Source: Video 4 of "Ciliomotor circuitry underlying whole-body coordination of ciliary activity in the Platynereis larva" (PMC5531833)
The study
The authors map the neurons that connect to the multiciliated swimming cells of the larva by electron microscopy, and use calcium imaging, transgenic labelling and neuron ablation to ask how ciliary activity is controlled.

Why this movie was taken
It is a close-up, at a higher frame rate than the other recordings, of the ciliary band (prototroch) of an untreated larva 48 h after fertilization, held between slide and coverslip. The larva expresses the calcium sensor GCaMP6s everywhere, from mRNA injected into the egg (brighter when calcium rises). Two panels show the same field: left, the GCaMP6s signal in a blue false-colour scale; right, differential interference contrast (DIC), which shows the cilia and body edge. Recorded at 45 frames per second, but only every 10th frame is kept, so successive distinct frames should be about 0.22 s apart; fast beating is undersampled. The file seems to repeat frames (about 334 distinct of 668). No clock or scale bar is given.

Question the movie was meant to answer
How, if at all, does calcium in the ciliary band cells relate in time to what their cilia do?

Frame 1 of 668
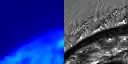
The prototroch is the larva's swimming engine, a ring of multiciliated cells around the body whose many long motile cilia beat together to drive water past the larva. Each cilium is driven by dynein motors sliding its microtubule doublets. In many ciliated cells, calcium can change beat frequency or waveform, or stop the beat, with the effect differing between cell types. In this larva the band cells also receive neuronal input, so a nerve signal could depolarize them, let calcium in and switch the cilia between swimming and arrest. GCaMP6s reports calcium in all tissues here, while DIC shows the cilia, so the two can be compared in time.

At the start, the band cells are probably at resting calcium, with their cilia beating. GCaMP6s is dim along the body margin and somewhat brighter deeper in, but sensor amount and tissue thickness also set that brightness, so it is only a baseline. Outside the dark body edge, the cilia form a broad, finely mottled fringe with faint streaks reaching into the water, rather than crisp, still bundles. That fits beating, though one frame cannot prove motion. The test is whether a calcium rise in these cells coincides with a change in their cilia.

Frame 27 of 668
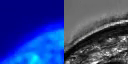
The band cells switch from beating to arrest within about 0.7 s, and their calcium rises as they do so. For roughly the first 1.5 s the fringe keeps reshaping into shifting folds while GCaMP6s sinks slightly to baseline, confirming the beating suspected earlier. The fringe then breaks up into a few upright tufts, and about 0.4 s later the cilia lie in a smooth, thin layer against the body, as if held closed.

GCaMP6s along the margin is at baseline at the first tufts, only just rising at the next sample, and climbs steeply once the cilia are down. The start of the rise and the ciliary change are therefore within about 0.2 s of each other, while most of the rise follows closure. That need not mean calcium follows closure, because GCaMP6s responds slowly. The dark margin just under the cilia broadens slightly as they fold, but deeper landmarks hold still, so movement does not explain the rise.

Probably a nerve signal depolarizes the coupled or co-innervated band cells, and calcium entry makes the axonemes hold one position. A deeper spot brightens too; its identity is unclear.

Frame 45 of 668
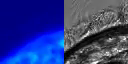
The arrest ends and the band cells swim again, completing one close-and-reopen cycle. The cilia stay pressed against the body for about another 0.7 s while GCaMP6s keeps climbing in the band, as if calcium entry continues throughout the closure. Within roughly 0.2 s the cilia then spring out into long curved bundles. Folds that change shape and place along the band show renewed beating, probably in metachronal waves.

GCaMP6s has just stopped rising, and is still essentially at its peak, when the cilia are first seen open; it then sinks over more than a second towards baseline. Beating therefore resumes while the signal is still high, so a high level alone does not hold the cilia closed. Other work on this larva reports that cilia stay arrested while calcium is increasing and resume when it starts to decrease (PMC7017327), which this release fits. A fall below a threshold hidden by the slow sensor remains possible. Probably the excitatory drive ends, and pumps and exchangers remove calcium from cell and cilia.

Deeper landmarks hold still, so the decline is not simply movement. The faint outer rim, however, drops abruptly as the cilia lift, so it probably reflects their folded layer. The deeper spot rises and fades alongside the band, suggesting shared activation.

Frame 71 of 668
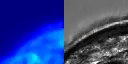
The band cells swim for about another 1.5 s, then arrest again, but this closure takes two attempts. While the fringe keeps folding and reshaping, GCaMP6s sinks toward baseline, so calcium is cleared during beating. The cilia gather into separate long, upright tufts while the tissue signal is still low, and fold flat about 0.2 s later. At the next sample they stand out again in long bundles along the whole visible band, and by the one after they are down once more, with one tuft at the far end still upright. Only then do they stay closed, and band GCaMP6s, which had risen only a little through the false start, climbs steeply.

Internal landmarks stay still, so the rise is real calcium. The outer rim returns as the cilia fold down, supporting its link to the ciliary layer, and the deeper spot brightens again too.

The whole visible stretch closing, lifting and closing together suggests a shared drive that arrives in pulses, the first perhaps too weak to hold the cilia. In this larva, other work implicates the cholinergic MC neuron, which contacts all prototroch cells, in closures (PMC5498132). These samples cannot prove that calcium rises before the cilia change.

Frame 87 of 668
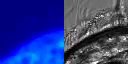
The band cells end their second arrest and resume swimming, repeating the first reopening. Calcium climbs through another half second of closure, then within about 0.3 s the cilia lift into long, crossing bundles. Over the next second these give way to a more ordered fringe with shifting folds, probably as neighbouring cilia recover metachronal coordination through the water they move.

GCaMP6s is only slightly below its peak in the first open view, then falls steeply during beating. Release therefore comes close to the sensor's peak, as expected if drive stops and free calcium drops faster than GCaMP6s reports. The deeper spot follows almost the same course.

Faint signal now appears out in the water among the lifted cilia and is gone about half a second later, although they remain extended. This supports attributing the rim to cilia and suggests calcium falls inside them too, though spreading and blur of the beating cilia could also dim it.

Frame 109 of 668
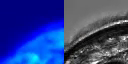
The band cells beat for a little over another second, then arrest a third time, again with a brief false start, and calcium rises through closure. GCaMP6s sinks slightly while the fringe keeps reshaping. Nearly all the cilia then fold, but about 0.2 s later those along the half of the band at one end are standing out in long bundles while the rest stay down. By the next sample all lie against the body, and the band's GCaMP6s, which had barely risen, starts to climb steadily. The second closure also came undone once before it held, so the first pulse of motor drive may often be too weak or short, with cells differing in whether they let go.

A deep cell or small cluster behaves differently: it flashes strongly during beating, then fades over about a second as the band stays low. Its calcium is therefore not locked to arrest, and its identity is unknown. The previously noted deeper spot still brightens with closure. The flash appears within about 0.4 s, so the sensor can report a large rise quickly, though the band's smaller rise may be slower to show.

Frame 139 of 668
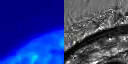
The band cells hold their third arrest longer than either earlier one, and calcium stays raised for as long as the cilia remain closed. GCaMP6s climbs for about a second while the cilia lie flat, then levels off for roughly another second with them still down. This plateau suggests continuing entry balanced by removal, probably under sustained or repeated motor drive. It also shows that reaching peak calcium does not itself trigger release.

The cilia then spring into long, curved bundles extending far into the water while GCaMP6s is only modestly below its plateau. About half a second later the signal has fallen steeply and the fringe is finely broken up, consistent with renewed beating. Because any early decline is slight, the sensor cannot show whether free calcium had already fallen enough to permit release.

The deeper spot again follows the band, and faint signal again appears briefly among the lifted cilia. Internal landmarks hold still, so tissue movement does not explain the rise and fall.

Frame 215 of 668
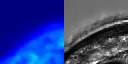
The band cells swim for about 7 s, much longer than the earlier bouts, then arrest a fourth time. GCaMP6s falls during the first 1.5 to 3 s of beating and then stays low, while the cilia form slanting folds that change position along the band, consistent with metachronal waves too undersampled to give speed or direction. Sustained beating therefore goes with low calcium, and the varying swim lengths suggest an irregular external drive rather than a fixed cycle within the cilia.

About 5 s into this stretch the swim falters: in a single sample the cilia along much of the band lie nearly flat and the rest stand in tufts, and by the next all are beating again. Band GCaMP6s does not measurably rise, so a very brief or weak input may stall cilia without loading the cell body with calcium.

The true arrest begins with upright tufts and the first small rise in GCaMP6s in the same sample. All visible cilia are flat 0.2 s later, when less than a tenth of the eventual rise has appeared or is to be expected from so slow a sensor; the signal then climbs steadily, with the outer rim and deeper spot returning as before.

A deep cell or cluster flashes strongly early in the swim, then is dim about 1.4 s later. No sustained arrest follows for about 6 s, so this flash is unlikely to be an immediate closure command.

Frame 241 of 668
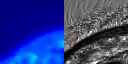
The band cells finish their fourth arrest and resume beating, with release again coming close to peak calcium. With the cilia flat, GCaMP6s climbs for about 1.5 s, then dips very slightly over the next 0.4 s while they are still down, the folded layer changing texture a little at one end. That dip is no larger than the wobble during the previous plateau, when the cilia stayed closed, so it cannot be called the trigger. At the next sample, 0.2 s later, long bundles stand out along most of the band and the signal has clearly dropped. It keeps falling steeply, but is still about a quarter of the way up when a broken, reshaping fringe shows renewed beating.

This order favours release when motor drive ends and calcium stops rising or starts to clear, although sensor lag hides the exact moment. The deeper spot rises, peaks and fades with the band, strengthening the case for shared drive. Deep tissue landmarks stay still, so movement does not explain the fall, and the outer rim again disappears as the cilia lift.

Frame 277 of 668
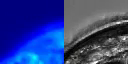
The band cells beat for about 3 s more, then enter a fifth arrest. GCaMP6s sinks for about another second, with the deeper spot, while the fringe is already folding and reshaping. Beating therefore does not need calcium to return fully to rest. The smooth and ruffled stretches along the ciliary bases keep changing, as expected if neighbouring cilia pass through different stroke phases in metachronal waves.

The fringe then breaks into long, straight, upright tufts while band GCaMP6s is only just leaving baseline. About 0.2 s later every visible cilium is flat, with roughly a sixth of the calcium signal present, and over the next half second both band and deeper spot brighten strongly. The tufts are probably the first stage of arrest, with cilia stalling together before folding, and the sensor lagging behind calcium entry.

The dark margin under the band broadens slightly as it closes, as in earlier closures, while deeper landmarks do not move, so the rise is real calcium.

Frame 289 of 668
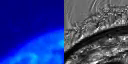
The band cells end a brief fifth arrest and resume swimming, and this time calcium peaks as the cilia let go. GCaMP6s climbs for nearly half a second with every cilium flat. About 0.2 s later it is still at its highest, yet cilia along one stretch already stand out as long, nearly parallel bundles while those farther along are only lifting. By the next view the fringe is folding and band GCaMP6s has dropped clearly, and it keeps falling as the folds change shape.

Release at peak signal, with the fall starting at the next sample, shows that a high calcium level does not by itself hold the cilia closed. Probably the drive stopped, calcium ceased to rise, and sensor lag hid any first fall. The staggered lifting suggests that cells let go at slightly different times, or that opening spreads mechanically.

Upright bundles thus occur in both directions, so this posture alone does not signal arrest. The deeper spot rises and decays in step with the band, within the time between samples, so the two probably share the same drive.

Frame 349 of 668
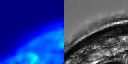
The band cells go through a sixth arrest, swim for about 2 s, and are in a seventh, with calcium raised in both closures. The sixth follows a swim so short that GCaMP6s had not returned to rest. After about 0.7 s closed, the cilia spring into long bundles along the whole visible band for a single sample, then fold flat again. GCaMP6s, which had been climbing, stalls at that moment and resumes its rise only once the cilia are down. A second, smaller lift at one end also comes as the signal dips. Closure thus seems to need continuing calcium entry, as if motor drive lapses and is renewed; other work on this larva links arrest to rising calcium rather than to its level (PMC7017327).

Once the fringe reopens for good, the signal keeps sinking through about a second of beating. The fringe then breaks into tufts, folds flat within 0.2 s, and the band and deeper spot brighten again. Closures now recur every few seconds, probably because motor drive has become more frequent after the long swim.

The body jerks sideways and back once during the sixth arrest, perhaps a muscle twitch. About 0.7 s later a deep cell or cluster, perhaps the earlier flasher, flashes while the cilia are closed, and reopening follows 0.7 s after that. With earlier flashes during beating, it seems locked to neither phase. Another spot, just inside the band, stays bright through beating, so not all tissue calcium tracks the cilia.

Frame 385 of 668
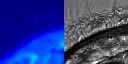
The band cells hold their seventh arrest for about 3 s more, then swim again, and midway the closure partly fails and is renewed. GCaMP6s keeps climbing for about 1.3 s with every cilium flat. Then, in a single sample, cilia along about half of the band stand up in long bundles while the rest stay folded, and the signal drops slightly from its peak. By the next sample nearly all are down again. GCaMP6s levels off and then creeps back to its earlier peak, with the cilia closed throughout. The deeper spot dips alongside.

A momentary release interrupted the sixth arrest too, also as calcium stopped rising. Probably the motor drive comes in bursts, and a second burst arrived soon enough to close the freed cilia again before beating was re-established. Why half the band let go while the rest held is unclear; cells may differ in sensitivity or input.

When the cilia finally stand out in long, nearly parallel bundles, band calcium is only slightly below this second peak. It falls steeply within the next 0.7 s as the bundles give way to a ruffled, folded fringe, consistent with renewed beating.

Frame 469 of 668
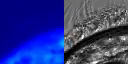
The band cells make one more arrest, their eighth, and then settle into a longer swim, with calcium following the same course. GCaMP6s falls while the cilia beat for about 2 s. Most of the band then folds in one step with a last tuft standing, and the signal begins to rise in that same sample; 0.2 s later every visible cilium is flat. After about 0.9 s closed, a few isolated tufts lift for two samples while calcium pauses in its rise, then fold again. The whole fringe opens about 0.7 s later, so this arrest lasted a little under 2 s and was again nearly broken partway. Band calcium and the deeper spot are still clearly raised at opening, and both fade over the next 1.6 s, so beating again resumes before the sensor signal has cleared.

For the last 3 to 4 s the fringe keeps reshaping at low calcium, and no closure interrupts it. The motor drive has probably paused.

Long, straight bundles stand at one end of the band while its neighbours keep reshaping, so extended cilia also occur within ordinary beating. The persistent spot just inside the band stays bright through the swim, dimming only slightly.

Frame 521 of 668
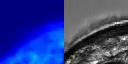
The band cells complete their longest swim so far, then arrest for a ninth time, with calcium rising again. For nearly 5 s more the fringe keeps folding and reshaping while band GCaMP6s stays low and almost flat, so this swim lasted about 10 s. A steady low signal over so many beats argues that calcium is not needed at a raised level to keep the cilia beating. Single stretches briefly gather into taller tufts during the swim, but their neighbours keep beating and calcium does not rise.

At the end the fringe breaks up from one end into long curved tufts over two samples, and GCaMP6s lifts just above baseline as it does so. About 0.2 s later every visible cilium is folded into a smooth layer against the body, and the band, outer rim and deeper spot brighten together, probably because the paused motor drive has resumed. Less than half of the signal's rise has appeared by then.

The main deep landmarks hold still, although the dark margin under the cilia broadens slightly, as in earlier closures. The persistent spot inside the band changes little.

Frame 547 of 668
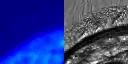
The band cells end their ninth arrest after roughly 2 s and resume swimming, with release beginning as calcium stops rising. GCaMP6s climbs for about a second with every cilium flat. It then levels off for nearly a second, and in that time the closure wavers: a few tufts lift along part of the band for one sample and fold again. About 1.3 s into this interval, cilia stand up in straight, tight tufts at two separate places while those between remain folded. The signal slips further as these sink back and others rise, and 0.4 s after the two tufts appeared the whole fringe is open. It is soon finely broken up, consistent with renewed beating, and band calcium falls steeply.

Two separate starting sites argue against opening that spreads only from one end. More likely, the shared drive weakens, calcium stops rising, and cells or groups of cilia let go at slightly different times, though mechanical coupling may help their neighbours follow.

The deeper spot stays near its peak through the first lifting, then fades with the band, with a lag barely longer than one sample interval at most. Internal landmarks hold still, so movement does not explain the calcium fall.

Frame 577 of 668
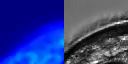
The band cells swim for about 3 s, then arrest a tenth time, and the cilia are fully closed before most of the calcium signal appears. For about 2.7 s after the last view, the fringe keeps forming slanting folds that change place along the band, consistent with metachronal beating, while GCaMP6s and the deeper spot sink slightly and then stay low. Between one sample and the next, about 0.2 s, every visible cilium goes from ordinary folds to a flat layer. Band GCaMP6s is then barely above its swimming level, with the outer rim just returning; half a second later it has covered only about a quarter of its way up, and the rim and deeper spot are brighter too.

No upright-tuft stage is seen this time, so it is either very brief or not needed for closure. Probably a small or local early calcium rise, perhaps within the cilia, is enough for arrest, and the slow sensor reports continued entry afterward. Deep landmarks stay in place during this closure, so movement does not explain the brightening.

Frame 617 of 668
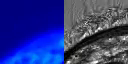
The band cells end their tenth arrest and resume swimming, but they release, close again and release a second time. With every cilium flat, GCaMP6s does most of its rising over about 1.3 s, underlining the delay between closure and sensor. The signal then slips down gently for nearly a second, with a few cilia lifting at one end. About 2.4 s into this interval the whole visible fringe is suddenly open and tangled. At the next sample it is folded flat again and stays so for about half a second, and over that time the falling signal halts. Then the cilia stand out in long bundles, those at the far end last, and GCaMP6s resumes its fall while the fringe becomes finely broken and reshapes, consistent with renewed beating.

The first release comes only after calcium has been declining, and the refolding coincides with a halt in that decline, as expected if a further burst of motor drive brings renewed entry. Cells again let go at slightly different times.

A separate deep cell or cluster, perhaps the earlier flasher, lights up as the cilia refold and fades within about 1.5 s. Its earlier flashes fell during beating and within a closure, so this does not show that it commands either.

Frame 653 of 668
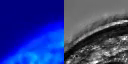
The band cells swim for about 3 s more, interrupted once, then enter an eleventh arrest, again closing in stages with the calcium signal following. While the fringe keeps forming slanting folds that change shape, GCaMP6s stays low in the band, as expected when motor drive is absent. About 2.4 s in, the fringe collapses for a single sample into a few soft tufts along the whole visible band, then beats again at the next. Band GCaMP6s does not measurably rise, so this looks like a closure that was started and dropped.

About 0.9 s later the cilia fold flat along one end while the rest stand in long, straight tufts, with band GCaMP6s still at its swimming level. Fewer tufts stand 0.2 s later, as the signal starts up, and after another 0.2 s every visible cilium is flat, the outer rim is back and the band is clearly brighter. Internal landmarks stay still, so this rise is real calcium.

The split between folded and upright cilia suggests that neighbouring cells, or groups of them, respond to a shared command at slightly different times. The tuft stage is brief, so the tenth closure could simply have passed through it unseen. Faint signal among the extended cilia just before closure may reflect sensor inside them, but tight bundling could make it more visible without any calcium change.

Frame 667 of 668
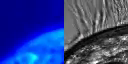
The band cells finish their eleventh arrest, and once more calcium peaks while the cilia are closed and starts to fall as they let go. With every cilium flat, GCaMP6s climbs for about another 1.1 s, so most of the rise again follows closure. At the next sample it has slipped slightly below its peak, and a few long cilia stand up along one stretch. Within another 0.2 s most of the band has sprung into long bundles, while cilia at one end are still low. This staggered release fits motor drive ending and cells letting go at slightly different times. Faint signal reappears among the lifted cilia, and the deeper spot stays bright. The movie ends before beating visibly resumes.

Across all the sustained arrests seen, band calcium rises during closure and falls during beating, and release comes near the peak or soon after it, when the signal has stopped rising. That fits other work on this larva linking arrest to increasing calcium rather than to its level (PMC7017327). Two arrests nonetheless held for about a second on a calcium plateau, and brief stalls occurred without a measurable rise. Sensor lag and the lack of any manipulation here leave cause and exact order unproven.

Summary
The prototroch's multiciliated cells drive swimming and switch repeatedly between beating and arrest. The movie covers about 74 s, judging from the recording rate, and the band makes eleven sustained arrests. During swimming, the fringe keeps reshaping, consistent with metachronal waves, while GCaMP6s falls and then stays low. During arrest, all visible cilia fold flat against the body, usually via upright tufts and within about 0.5 s, and band calcium rises over one to two seconds, sometimes reaching a plateau. Release springs the cilia into long bundles near or soon after peak calcium; beating resumes as the signal falls.

Arrests begin near 2, 7 and 11 s, then after a 7 s swim near 23 s. Two follow near 30 and 33 s, a seventh near 38 s and an eighth near 45 s. A 10 s swim ends near 57 s, and the last two arrests begin near 63 and 72 s. Many arrests are not clean: the cilia lift for a sample or two, in part or along the whole visible band, and fold again. Twice during swims they stall for a single sample. The irregular pattern probably reflects intermittent, bursting motor-neuron drive; the cholinergic MC neuron is active during closures in this larva (PMC5498132). The last frame (74 s) catches the eleventh release, with some cilia still low.

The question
Band calcium rises with ciliary arrest and falls with beating in every sustained arrest, so the movie answers the basic question clearly. It is rising with folded cilia at frames 109 and 521, and falling in the reopened fringe at frame 289. At frame 667 it is still high while most cilia have sprung out. The long, low-calcium swim before frame 521 shows that beating needs no sustained rise.

The level of calcium does not set the state: cilia can be flat when the signal has barely risen and open when it is at its peak. Closure goes better with rising calcium, and release with the end of the rise, as other work on this larva reports (PMC7017327). The fit is imperfect, since the third and ninth arrests held for about a second on a plateau.

The exact order is answered only partly. The rise becomes visible at about the time the cilia first change, within about 0.2 to 0.4 s, but most of it follows closure, as expected of slow GCaMP6s. Cause is not tested, since nothing here was manipulated.

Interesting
1. Several arrests were interrupted by a brief lifting of the cilia (for example near 34, 40, 46 and 66 s), and band calcium paused or dipped at these moments before the closure held again or, once, before final release. Motor drive may arrive in bursts, with release whenever entry lapses. Confidence is moderate, because it recurs, but each lift lasts only one or two samples. Recording the motor neuron, ciliary calcium and cilia together at full speed could test it.

2. Cilia release in patches, with two separate starting sites in the ninth arrest, half the band lifting alone near 40 s, and an unopened end at frame 667. Neighbouring cells may differ in input or sensitivity. The staggering is clear; its cause is uncertain. Faster imaging with calcium measured per cell, plus blocking any gap junctions, could separate these from mechanical coupling.

3. Deep tissue shows two patterns: one spot rises and falls with the band almost in step, while another flashes four times, during both beating and closure. The first may share the motor drive; the second may be a separate neural or muscle rhythm. Confidence is moderate for the patterns, low for identity. Cell-type markers and targeted ablation could identify them.

